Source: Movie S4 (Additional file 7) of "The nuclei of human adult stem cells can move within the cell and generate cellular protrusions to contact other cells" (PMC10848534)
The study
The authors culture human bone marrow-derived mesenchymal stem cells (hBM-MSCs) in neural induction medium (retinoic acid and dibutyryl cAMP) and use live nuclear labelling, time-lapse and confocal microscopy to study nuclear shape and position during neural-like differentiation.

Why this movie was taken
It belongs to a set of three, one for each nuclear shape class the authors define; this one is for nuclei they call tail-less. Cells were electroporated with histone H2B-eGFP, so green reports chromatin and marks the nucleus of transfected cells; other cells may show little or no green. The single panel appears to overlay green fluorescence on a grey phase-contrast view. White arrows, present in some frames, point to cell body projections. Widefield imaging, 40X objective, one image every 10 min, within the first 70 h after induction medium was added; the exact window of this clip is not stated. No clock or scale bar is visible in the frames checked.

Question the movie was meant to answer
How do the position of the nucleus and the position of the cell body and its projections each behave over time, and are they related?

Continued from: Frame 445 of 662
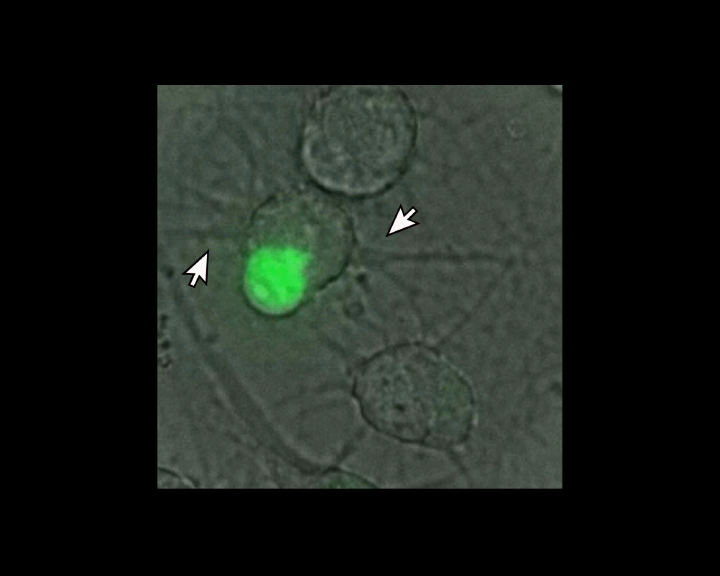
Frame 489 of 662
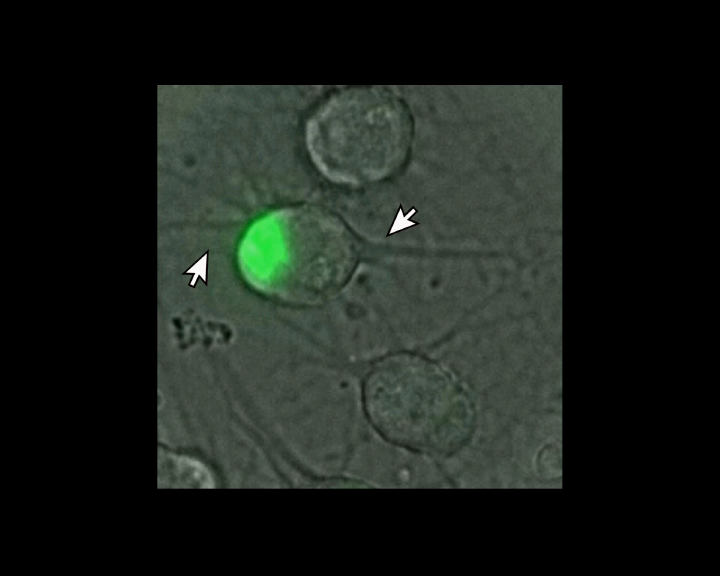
The nucleus completes another stretch of its circling, at an uneven pace, and returns to about the side it started from. At first it stays in its lobe while the hollow deepens beside a sharpening chromatin beak that points into the cytoplasm. It then turns about 50 degrees over roughly half an hour, beginning within the lobe and ending at the pole facing away from the small dark body, and slows again. Bright granules, clear late on, lie on the opposite, lower flank, which again fits rotation of the contents. Changing tension in cytoskeletal links could explain the uneven pace.

The lobe disappears as the nucleus leaves and the body becomes a smooth oval, supporting a link between nucleus and bulge without showing which drove the other. The beak then blunts, leaving a cap against the membrane and no tail, so it was another reversible deformation.

The nucleus now lies near one projection's base without entering it, while the opposite projection rebuilds a cone-shaped base after rounding. Both projections hold their directions, again favouring loose coupling. The neighbour separates early, before most of the turn, so its contact did not immediately drive it.

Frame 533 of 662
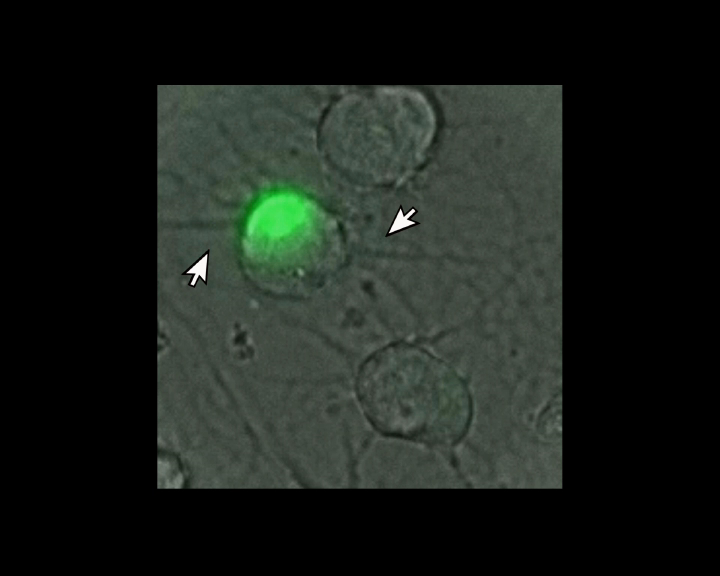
The nucleus continues its circling, turning with the cell's contents from the pole facing away from the small dark body back toward the neighbour's side. After an early pause, its H2B-labelled chromatin and the bright granule opposite it swing the same way through roughly similar angles. That match strengthens the case for coordinated rotation over nuclear sliding alone, probably driven by motors or cortical flow, although the whole rounded body could also be turning. Apart from its one clear backtrack, the nucleus has gone round in a single sense and is now more than one full circuit from where it began.

The cell body changes from an oval to nearly a circle with little change in projected area, as the cone at the projection near the dark body collapses to a thin strand, probably because cortical tension draws cytoplasm inward. Both projections keep their directions while the nucleus turns, again indicating loose coupling. The nucleus goes from an angular cap to a smooth oval without a tail; the broad haze beside it probably reflects tilt or defocus of chromatin in a thicker cell.

A brief bridge to the neighbour breaks before most of the turn. The lower cell develops clearer processes.

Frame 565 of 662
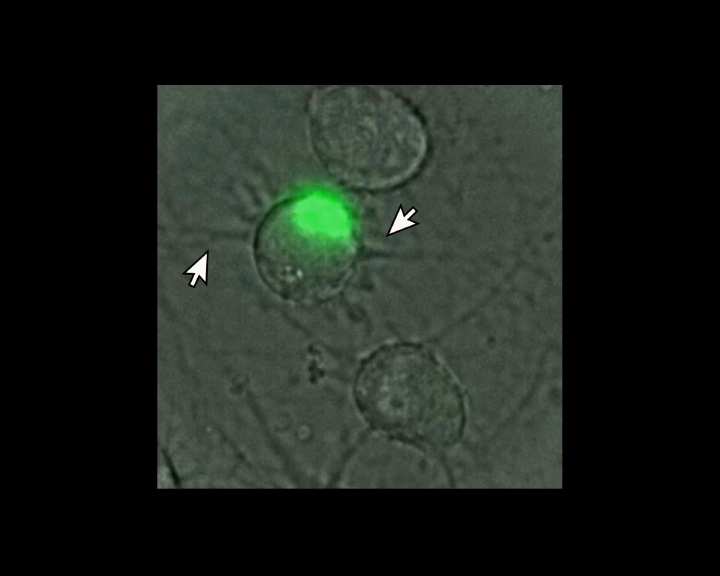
The nucleus continues its circling in the same sense, passing beneath the neighbour's side toward the projection near the small dark body. Its H2B-labelled chromatin turns gradually, then advances faster at the end. The bright granules opposite swing in the same sense by a similar angle, again fitting rotation of the contents, or of the whole rounded body.

The late advance is partly shared, because the body slides the same way, but the nucleus travels clearly farther. Short, fine strands fan out from the flank the body leaves, probably retraction fibres still adhering there. Both main projections keep their directions, so they are not turning with the nucleus.

The nucleus flattens its cytoplasmic face into a dome, then becomes an angular oval with one corner toward the nearby projection, still without a tail. Uneven cytoskeletal pulling or rotation could produce that corner.

The undivided neighbour returns to near-contact after the turning began, so contact did not start it. The lower cell narrows slightly.

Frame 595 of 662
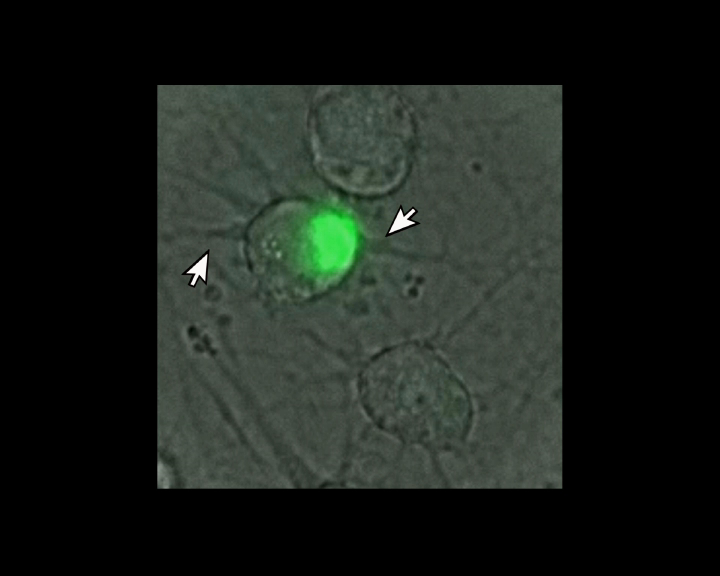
The nucleus continues its circling and reaches the side facing the projection near the small dark body. Its H2B-labelled chromatin turns in small, fairly even steps, over 40 degrees in about 50 min, and its long axis swings along the cortex with it. The bright granules opposite turn in the same sense by a similar angle. This again fits rotation of the contents, probably by motors or cortical flow, though the whole rounded body could be turning.

The body stretches into an oval late on, with a pointed shoulder and clearer fanning strands on the side away from the nucleus. Cytoplasm is probably spreading back along adhesions there. Because the nucleus moves the opposite way, and abuts the other projection without entering it, loose coupling still holds.

The nucleus first elongates, then becomes a compact oval with a slightly hollow cytoplasmic face and no tail, suggesting another reversible deformation or a tilt. The neighbour stays undivided and narrows, with fine strands bridging the contact meanwhile.

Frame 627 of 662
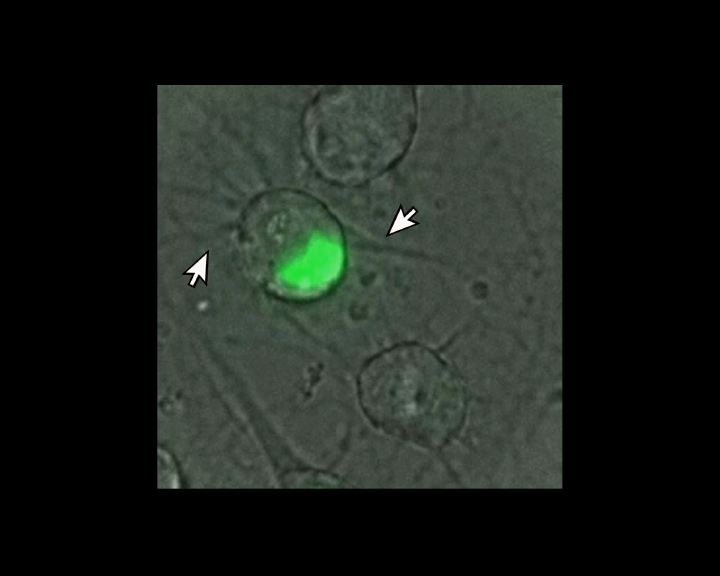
The nucleus continues its circling in the same sense, leaving the side facing the nearby projection for the flank toward the lower cell, and bends into a kidney shape again. Its H2B-labelled chromatin advances in steps with a pause between them. The granules opposite turn in the same sense through a similar angle, again fitting rotation of the contents or of the whole rounded body.

A hollow opens on the cytoplasmic face and deepens as the nucleus elongates along the cortex. Its recurrence suggests repeated indentation, perhaps by centrosome-associated organelles and microtubules. The cytoplasmic haze fades meanwhile, so tilt or focus may contribute; there is still no tail.

The body loses its pointed shoulder, becomes nearly circular and draws back slightly from the nearby projection, probably under cortical tension. That projection remains as a longer visible strand while the nucleus turns past its base, again favouring loose coupling. The neighbour widens and separates late, after most of the turn, so its departure did not start it.

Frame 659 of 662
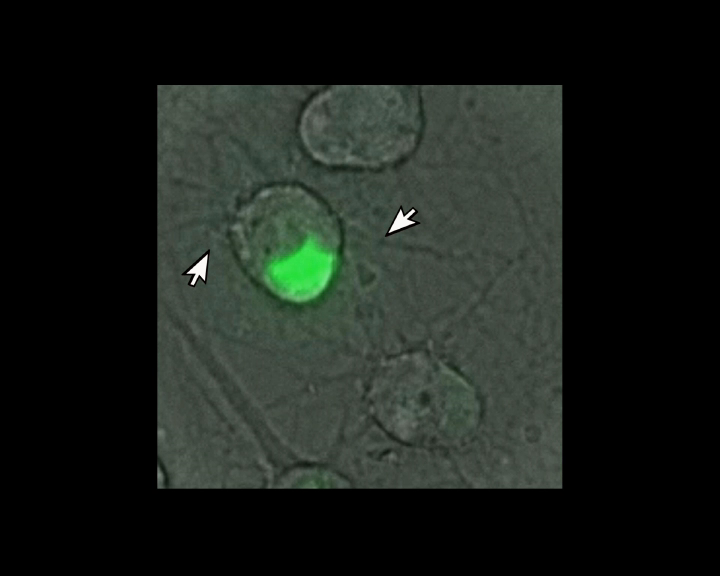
The nucleus takes two short steps along the cortex, then settles at the end of the cell nearer the lower cell, in line with the uneven motion seen before. The granules opposite turn slightly in the same sense before becoming indistinct, so rotation of the contents or of the whole rounded body remains possible. The kidney shape becomes a cap, with a beak of H2B-labelled chromatin pointing into the cytoplasm beside a persistent hollow. Probably cytoskeletal links pull on one edge while cytoplasm presses beside it; the beak stays short, not a tail.

The body stretches into an egg with the nucleus at its narrower end, but its centre stays in place. The projection near the small dark body fades only at the end, so retraction and defocus cannot be separated. Its direction stayed constant as the nucleus circled, which supports loose coupling.

The neighbour approaches, trails fine strands, then withdraws undivided. In the lower cell the faintly labelled compartment, probably its nucleus, remains bounded at the same side as before, so that nucleus is parked while its neighbour's has kept turning.

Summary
Retinoic acid acts on transcription, and dibutyryl cAMP activates PKA, which in other cells loosens actomyosin. The nucleus is held by lamins and coupled to the cytoskeleton through LINC complexes. The labelled cell starts polarised, its H2B-eGFP chromatin at the blunt end (frame 1). It rounds by about frame 45, keeping opposite projections whose bases collapse and rebuild. The nucleus stays eccentric and circles beneath the cortex in one prevailing sense. It passes the neighbour's side by 165, backtracks about 40 degrees by 201, nearly pauses from about 227 to 315, passes the lower cell's side around 415, returns to its starting side near 477 to 489, and ends on the lower cell's side at 659. The net turn is about 600 degrees, or 1.7 circuits. Chromatin beaks and hollows come and go without a tail. Each acquired image is held for about six file frames; 106 distinct images at 10 min span about 17.5 h, so the mean turn is about 35 degrees per hour.

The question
Largely answered for this cell. The projections keep roughly opposite directions, with bases that shrink and regrow, while the nucleus occupies very different positions between them (frames 165, 321, 489, 659). It enters neither projection, so nuclear position does not follow projection position. The body is less separable: it rounds, stretches and shifts, sometimes carrying the nucleus (around 115), whereas elsewhere the nucleus travels about three times as far as the body (351 to 445). A lobe of the body forms around the nucleus and vanishes as it leaves (445 to 477), so local body shape and nuclear position are linked. Turning of the whole body is unlikely, because projections rebuild at about the same places through more than one and a half circuits, but slip of the membrane cannot be excluded without a cortical marker. In the companion clip of a tailed nucleus, the nucleus also goes about once round between arrow-marked projections that mostly hold their places. In the uninduced control, the labelled nucleus stays oval in a flat cell over a similar time. A few cells cannot establish a general rule.

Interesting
1. When granules are distinct (about 1 to 60, 271 to 340 and 471 to 640), they lie opposite the nucleus and turn with it. The cell's contents may rotate as a unit, probably through microtubule motors or cortical flow; in cerebellar granule neurons, kinesin-1 has been reported to rotate the nucleus (PMC11310688). I am fairly confident of the co-rotation, not of its cause. Label microtubules and membrane, add fixed surface beads, and inhibit dynein, kinesin-1 or myosin II separately.

2. Beaks and hollows recur on the cytoplasmic face (frames 1, 321, 351, 471, 627, 659) as the nucleus circles. A structure travelling with it, perhaps the centrosome and Golgi, may indent it. Confidence is moderate, because tilt could mimic some shapes. Image centrosome, Golgi and lamin in 3D, and disrupt LINC complexes.

3. In the lower cell, a faintly labelled compartment, probably its nucleus, also travels: from one flank (about 39 to 77) to the side facing the labelled cell (about 121 to 201), then to the far side by about 283, roughly half a circuit in the same sense. It bulges the cell where it sits, then parks there to the end while the labelled nucleus keeps circling. Nuclear circling may therefore be shared by these cells but switch off independently, perhaps with adhesion or differentiation state. Confidence is moderate for the movement, because the signal is weak, and low for the reason. Track dye-labelled nuclei in many cells alongside adhesion and neural markers.

